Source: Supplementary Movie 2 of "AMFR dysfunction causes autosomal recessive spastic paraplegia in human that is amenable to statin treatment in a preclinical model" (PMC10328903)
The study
The authors investigate AMFR, an E3 ubiquitin ligase anchored in the endoplasmic reticulum membrane, in relation to hereditary spastic paraplegia, a disorder of lower limb spasticity and weakness. They use patient data, cultured human cells and a zebrafish line with a 5 bp frameshift deletion in exon 1 of amfra, one of two zebrafish orthologues of AMFR.

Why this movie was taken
It illustrates the touch-evoked escape response, a published behavioural assay for zebrafish models of this disease, in larvae at 3 days post-fertilization. Bright-field imaging, no fluorescent marker. Three panels side by side, each with one larva and a dark pointed object entering from the left: left, wild type (WT); middle and right, two homozygous mutants (amfra-/-). The labels give genotype only; no drug treatment is indicated. Frame interval and scale are not given; many frames are repeats (about 29 of 104 are distinct).

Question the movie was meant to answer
How do wild-type and amfra-/- larvae behave when touched, and do they differ?

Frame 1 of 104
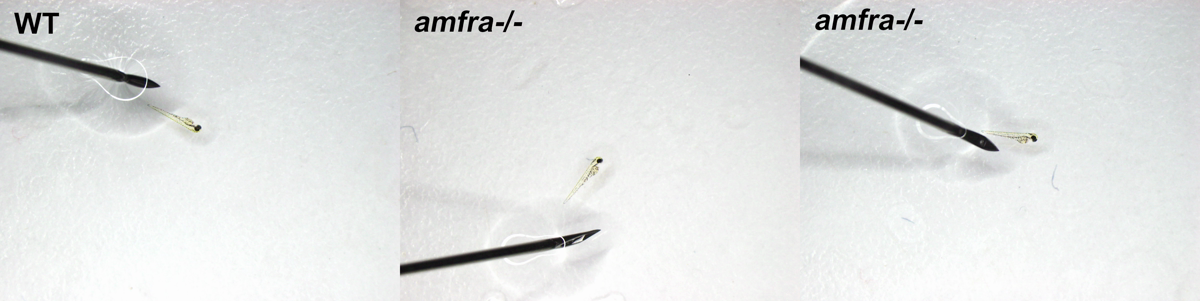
The three larvae are at rest, and their escape circuit has not visibly fired. Each lies with a roughly straight trunk, its tail nearest the probe and its dark-eyed head pointing away. The probe tip is close to the tail in all three and closest in the right-hand mutant, though a flat view cannot show whether it touches skin.

From other work, at 3 days a tail touch excites Rohon-Beard sensory neurons in the spinal cord, whose endings lie in the skin. Their signal reaches spinal interneurons and, through ascending paths, hindbrain reticulospinal cells such as the Mauthner neurons. These drive motor neurons and trunk muscle on one side while the other is inhibited, giving a fast bend, then alternating tail beats that carry the larva away.

The assay asks whether this chain works without normal amfra. AMFR tags proteins at the ER membrane for degradation and helps control sterol synthesis, so its loss could plausibly harm long axons, though weak sensation, synapses or muscle could also blunt escape. The remaining orthologue may compensate. Zebrafish lack a corticospinal tract, so this models motor output rather than spasticity itself. Both mutants have grossly normal body form at this magnification, so any difference must come from their movement.

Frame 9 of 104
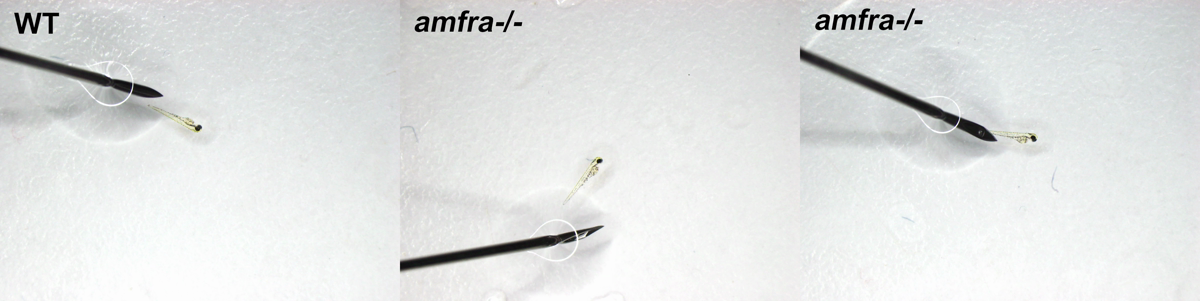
All three larvae stay at rest, with no C-bend, tail beat or change of heading, so the escape circuit has still not visibly fired in either genotype. Only the probe moves: it edges toward the tail in the wild type and the right-hand mutant, where its tip now overlaps or nearly meets the tail in this flat view, and it remains clear of the middle mutant's tail.

The right-hand mutant's stillness is not yet evidence of a deficit. The tip may lie above the skin, or may press too lightly to bring Rohon-Beard endings to threshold. The wild type is equally quiet, so the water stirred by the probe is evidently not enough to trigger escape here. This fits the known resting habit of 3-day larvae, which swim little unless stimulated, and it gives a calm baseline in which any later bend can more safely be attributed to touch.

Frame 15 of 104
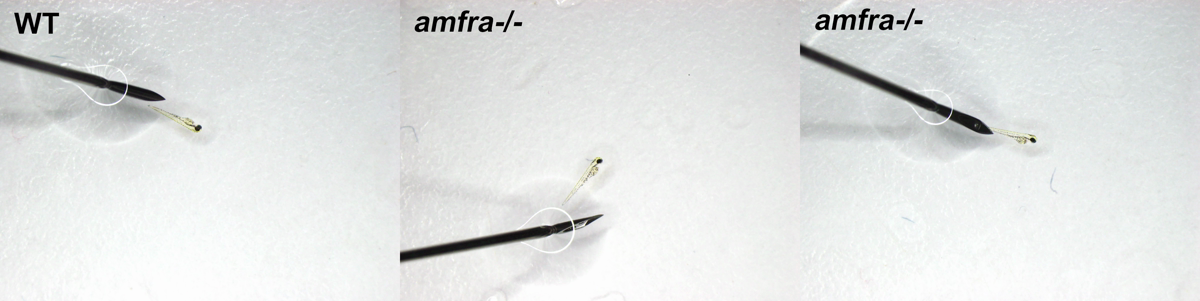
The right-hand mutant begins to be moved by the probe, while no larva has fired an escape bend. Its tip shifts sideways by a small fraction of a body length with the tail still partly beneath it, and the tail goes with it: the trunk tilts by about 7 degrees, stays straight, and its head hardly moves. A turn this small that follows the tip is probably passive, and it suggests that the tip has reached the skin, although water dragged along by the tip could also shift so light a larva. The wild type and the middle mutant keep exactly their old heading; the middle mutant's probe comes closer but is still clear of the tail.

From other work, a touch that brings the skin's sensory endings to threshold starts a bend within about 25 milliseconds (PMC6449028). The right-hand mutant's lack of a bend therefore means either that this contact was too light to excite the Rohon-Beard endings or that the signal failed on its way to muscle. The wild type has not been moved at all, so there is no comparable stimulus and no genotype difference yet.

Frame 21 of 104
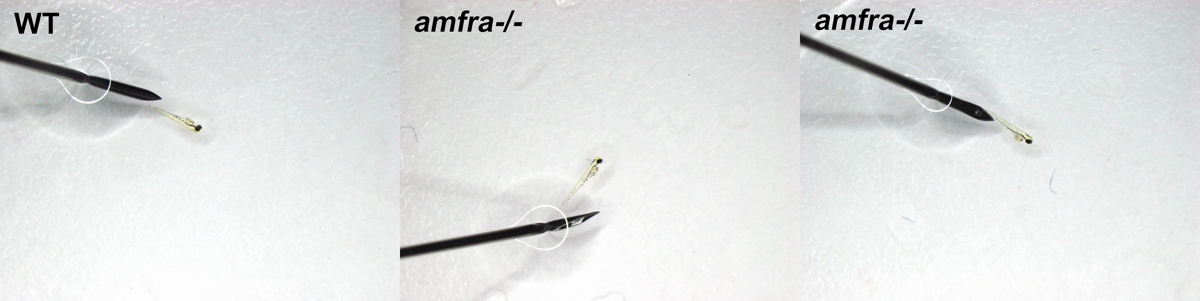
The right-hand mutant's trunk is turned further as a straight rod, probably by the probe rather than by its own muscles. Its tail swings sideways with the tip, tilting the trunk by another 22 degrees or so, more than half of it in one step between neighbouring distinct frames, while its head stays almost in place. An active escape would start with one side of the trunk contracting into a bend, and no bend or tail beat appears here.

Because tail and tip keep moving together, actual contact, or at least water dragged by the tip, is now more likely. If skin was touched, either the push stayed below threshold for the Rohon-Beard endings, or the signal failed somewhere between sensory neuron and muscle; passive turning cannot tell these apart.

The wild type and the middle mutant stay at rest, with no clear touch. Without a wild-type response to a comparable push, this is a first hint of weak responsiveness, not a genotype difference.

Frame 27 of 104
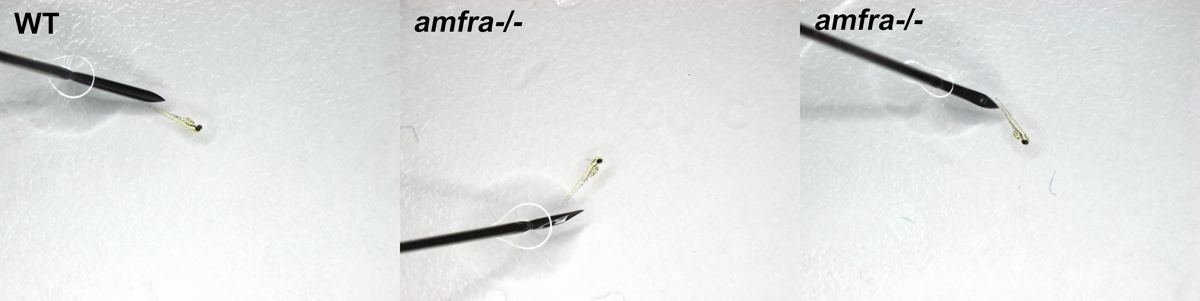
The right-hand mutant keeps being turned rather than swimming. Its tail follows the probe tip sideways, the trunk swings to a steeper angle, and the head barely shifts. The turn advances in small steps alongside the probe and is larger than before, with no C-bend or alternating tail beats, which strengthens the reading of passive rotation with the tail against or dragged by the tip.

The push now lasts over many frames, so a fleeting miss is harder to invoke. Rohon-Beard endings often respond best to the onset of a touch, however, so a slow, steady displacement may excite them poorly even in a healthy larva. The silence could therefore reflect a weak stimulus or a failed link from skin to muscle.

The wild type stays at rest beside its tip, and the middle mutant does too as its probe draws back near the tail. Neither is visibly displaced, so the genotypes still cannot be compared.

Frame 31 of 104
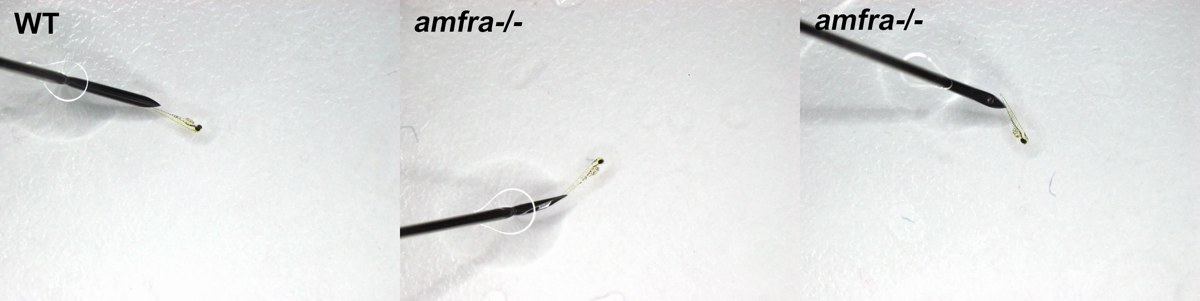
The middle mutant is now being moved by its probe, so its stimulus has become a probable touch. The tip has drawn back onto the end of its tail, and in the last distinct frame the tail shifts sideways with it: the straight trunk tilts by about 7 degrees while the head stays put, the same passive turn seen in the right-hand mutant. No C-bend has appeared in it yet. The wild type's tip also reaches its tail, but its trunk keeps its angle to within a degree or so, so contact there may only just have begun.

The right-hand mutant's tail is carried a little further sideways while the head hardly moves, still without tail beats. Its trunk has by now been turned by about 57 degrees in all, and its motor circuit has stayed visibly silent throughout.

The wild type's quiet still limits the comparison. Being near, or perhaps brushing, the tip does not make even a healthy larva flee, and the middle mutant has been displaced for only one distinct frame, so its stillness cannot yet be blamed on loss of amfra. A clear push on the wild type's tail is still the missing comparison.

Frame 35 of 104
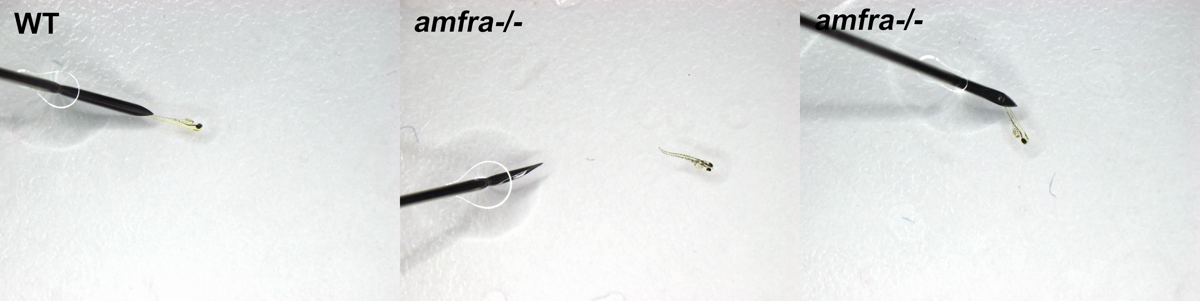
The middle amfra-/- mutant has fired its escape circuit and swum off, one distinct frame after its tail began to move with the tip. Between two neighbouring distinct frames it travels about a body length and turns roughly 50 degrees off its old heading; by the last frame it has gone about two body lengths, with its tail curved. The probe draws back meanwhile, so the larva was not pushed: trunk muscle drove this. The opening C-bend fell between frames, so its speed and angle cannot be judged. The larva also rolls from its side, with one eye showing, toward a back-up posture with both eyes in view, so it gains balance as well as distance.

In this larva at least, the path from skin through spinal cord, probably with hindbrain help, to muscle works without normal amfra. The other orthologue may compensate, or a defect may affect later swimming.

The wild type's tail now follows its tip, turning the trunk by about 11 degrees without a bend, while the right-hand mutant stays nearly still. A healthy larva evidently tolerates a small, brief displacement too. That softens my "first hint of weak responsiveness" in the right-hand mutant but does not remove it, because that larva has been turned some five times further without firing.

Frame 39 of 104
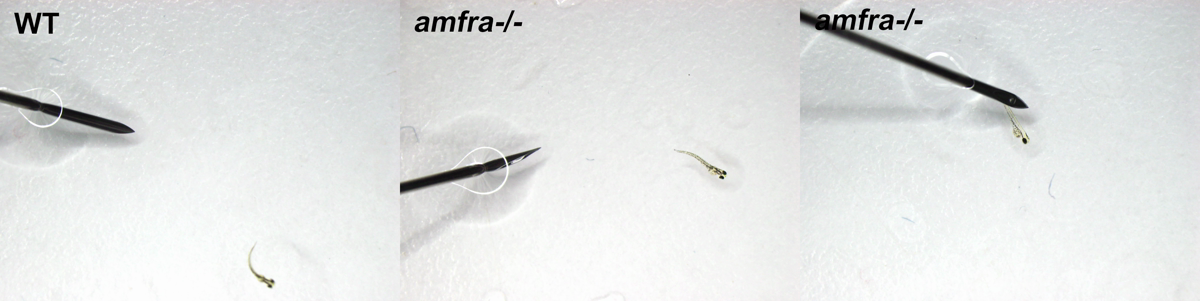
The wild-type larva has now fired its escape circuit, giving the healthy comparison that was missing. In one distinct frame it leaves the tip about a body length away, its trunk strongly curved and its heading turned well off the old axis. By the next it has covered roughly two more body lengths, tail still bent. The probe draws back meanwhile, so one-sided trunk contraction and tail beats, not pushing, drive this. Like the middle mutant before it, the wild type has rolled off its side, and both eyes now show from above. The curve in the first escape frame comes after displacement, so it may be a swimming stroke rather than the opening C-bend.

The middle mutant creeps forward only about a third of a body length. The bend in its tail reverses between distinct frames, so its spinal circuit is probably still driving weak alternating strokes that give little thrust. It escaped, but so far over a shorter path than the wild type. That could mean weaker sustained swimming, a lighter touch or ordinary variation, and the panels may not share a clock.

The right-hand mutant stays nearly still beside the probe, without a bend.

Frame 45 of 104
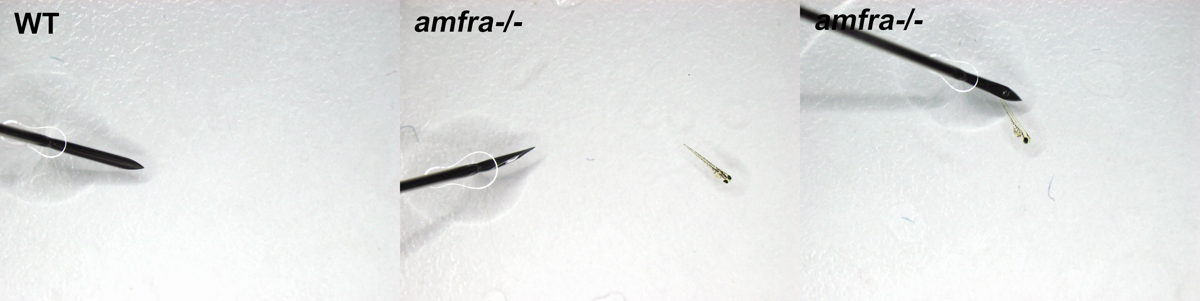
The wild-type larva's swim carries on until it leaves the view. It was still curved near the edge of the field, and in the next distinct frame it is gone, so its trunk muscle was still driving it, or it was coasting fast. Its total distance and stopping point cannot be measured, and its path so far is only a minimum.

The middle amfra-/- mutant ends its escape inside the field. Its curved tail straightens along a slightly turned heading, the body advances only about a tenth of a body length, and it then holds still, as expected once spinal motor drive stops and both sides of the trunk relax. It comes to rest with both eyes visible from above, rather than on its side as it lay before the touch, so the short swim also left it nearer upright. Its circuit therefore starts a swim and ends it in an orderly way, but after a shorter path than the wild type's. Reduced sustained drive or muscle output is possible, but one larva per condition and an uncontrolled touch cannot establish it.

The right-hand mutant stays unbent on its side beside the shifting probe, with no sign of escape.

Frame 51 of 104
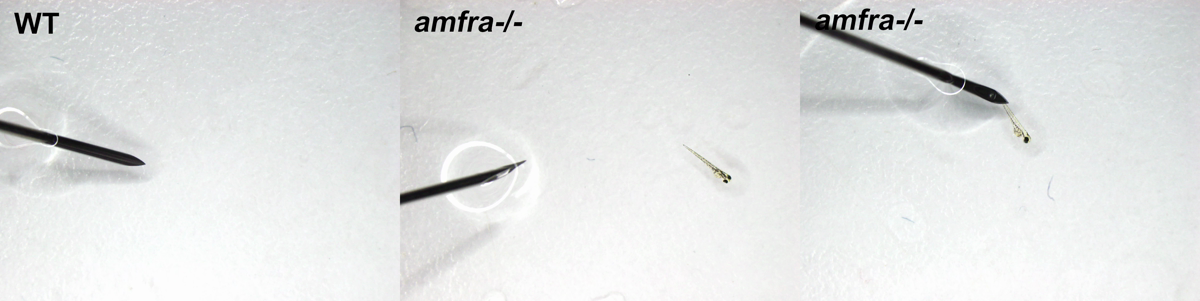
Neither visible mutant swims in this interval. The middle amfra-/- larva holds the straight posture and heading in which its escape ended, with no second swim bout while its probe stays almost three body lengths behind it. Its spinal swim circuit has evidently gone quiet after one short burst, and since nothing touches it again, this rest says nothing about fatigue or weakness. The wild type stays out of view, so whether it is still swimming or also at rest is unknown.

The right-hand mutant again shows no C-bend or tail beat as its tip draws back slightly, to the end of its tail, and its trunk keeps nearly the same angle. Its silence has now outlasted escapes in the other two panels, each of which came after the tail had been turned by only about 7 to 11 degrees, against 57 here. Reduced responsiveness in this larva is a fair suspicion. The force on the skin is unknown, however, so a gentler touch remains possible, and the middle mutant's escape shows that loss of amfra does not always block the response.

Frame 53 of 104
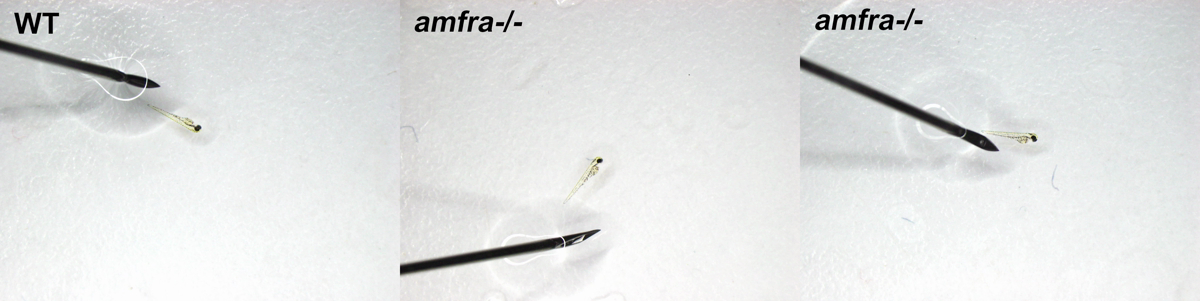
The larvae did not swim to these positions. All three change place and heading together in a single step, with every probe repositioned at the same moment, so this is a cut in the recording. The wild type, which had left the field, is back beside its probe. The middle mutant is again straight with its tail toward the tip, and the right-hand mutant has lost the angle it was passively turned to. This matches the opening arrangement and falls halfway through the movie, so it is probably a replay rather than a new trial.

The first pass therefore ends with the wild type escaping out of view, one amfra-/- larva making a shorter escape, and the other never visibly firing its escape circuit. Reduced and absent responses would fit impaired motor output, but also differences in touch. If this is a replay, later escapes add no independent evidence and say nothing about recovery or habituation.

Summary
A tail touch normally excites Rohon-Beard sensory neurons. Spinal and hindbrain circuits then drive trunk muscle into a fast bend and alternating tail beats; this chain is known from other work, and the movie shows only its motor output. All three larvae start at rest, lying on their sides with straight trunks. Between about frames 9 and 31 the right-hand mutant was turned like a rod by about 57 degrees, its tail following the probe and its head almost fixed, probably passively. The middle mutant's tail was shifted with its tip at frame 31 (about 7 degrees); it had fired by frame 33 and gone about two body lengths by frame 35, changing heading and rolling off its side. It made weak strokes to frame 39 and lay straight and still by frame 45. The wild type was turned about 11 degrees by frame 35, fired by frame 37, swam roughly three body lengths by frame 39 and had left the field by frame 41. The right-hand mutant showed no visible escape through frame 51. From frame 53 the movie repeats its first half frame for frame, so the second half is a replay and adds no independent trial.

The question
Partly answered. The wild type escaped vigorously and left the field. One amfra-/- larva escaped over a shorter path and stopped in view, while the other never visibly swam despite being turned much further than either larva that fled. In these examples the mutants respond less, which fits impaired touch-evoked motor output; a review of this mutant likewise lists an aberrant touch response and abnormal motor neuron branching (PMC11222423). Loss of amfra does not always abolish the response, however. With one wild type, two mutants, uncontrolled touch and no time scale, this movie alone cannot establish a genotype effect, measure speed or latency, or locate a fault in sensation, axons, synapses or muscle.

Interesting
First, two larvae of the same genotype behaved differently. Variable compensation by the other AMFR orthologue is possible, but so is unequal touch; my confidence is low. Repeated calibrated touches in many siblings, plus double mutants, would test this.

Second, the right-hand mutant was silent through a large turn. Touch neurons may respond mainly to rapid onset, but its tail was turned by up to 13 degrees between distinct frames, at least as fast as the 5 to 7 degrees in the two larvae that fled, if the panels share a clock. A slow push is therefore a weaker excuse than it seems; a light one remains possible. I am fairly sure of the stillness, less of its cause. Calibrated pushes with calcium imaging of Rohon-Beard and motor neurons would separate sensory from motor failure.

Third, the middle mutant swam, rolled off its side and came to an orderly stop, so its circuit can start and end a bout. Any defect there may lie in sustained drive. In a companion movie of this study, the traced axon branches leaving the spinal cord, probably motor, have about 40% less projected length in amfra-/- than in wild type, in one tracing each. Sparser innervation could limit thrust, but that link is a guess. High-speed video of tail beats, with motor nerve recordings and direct muscle stimulation, would test it.

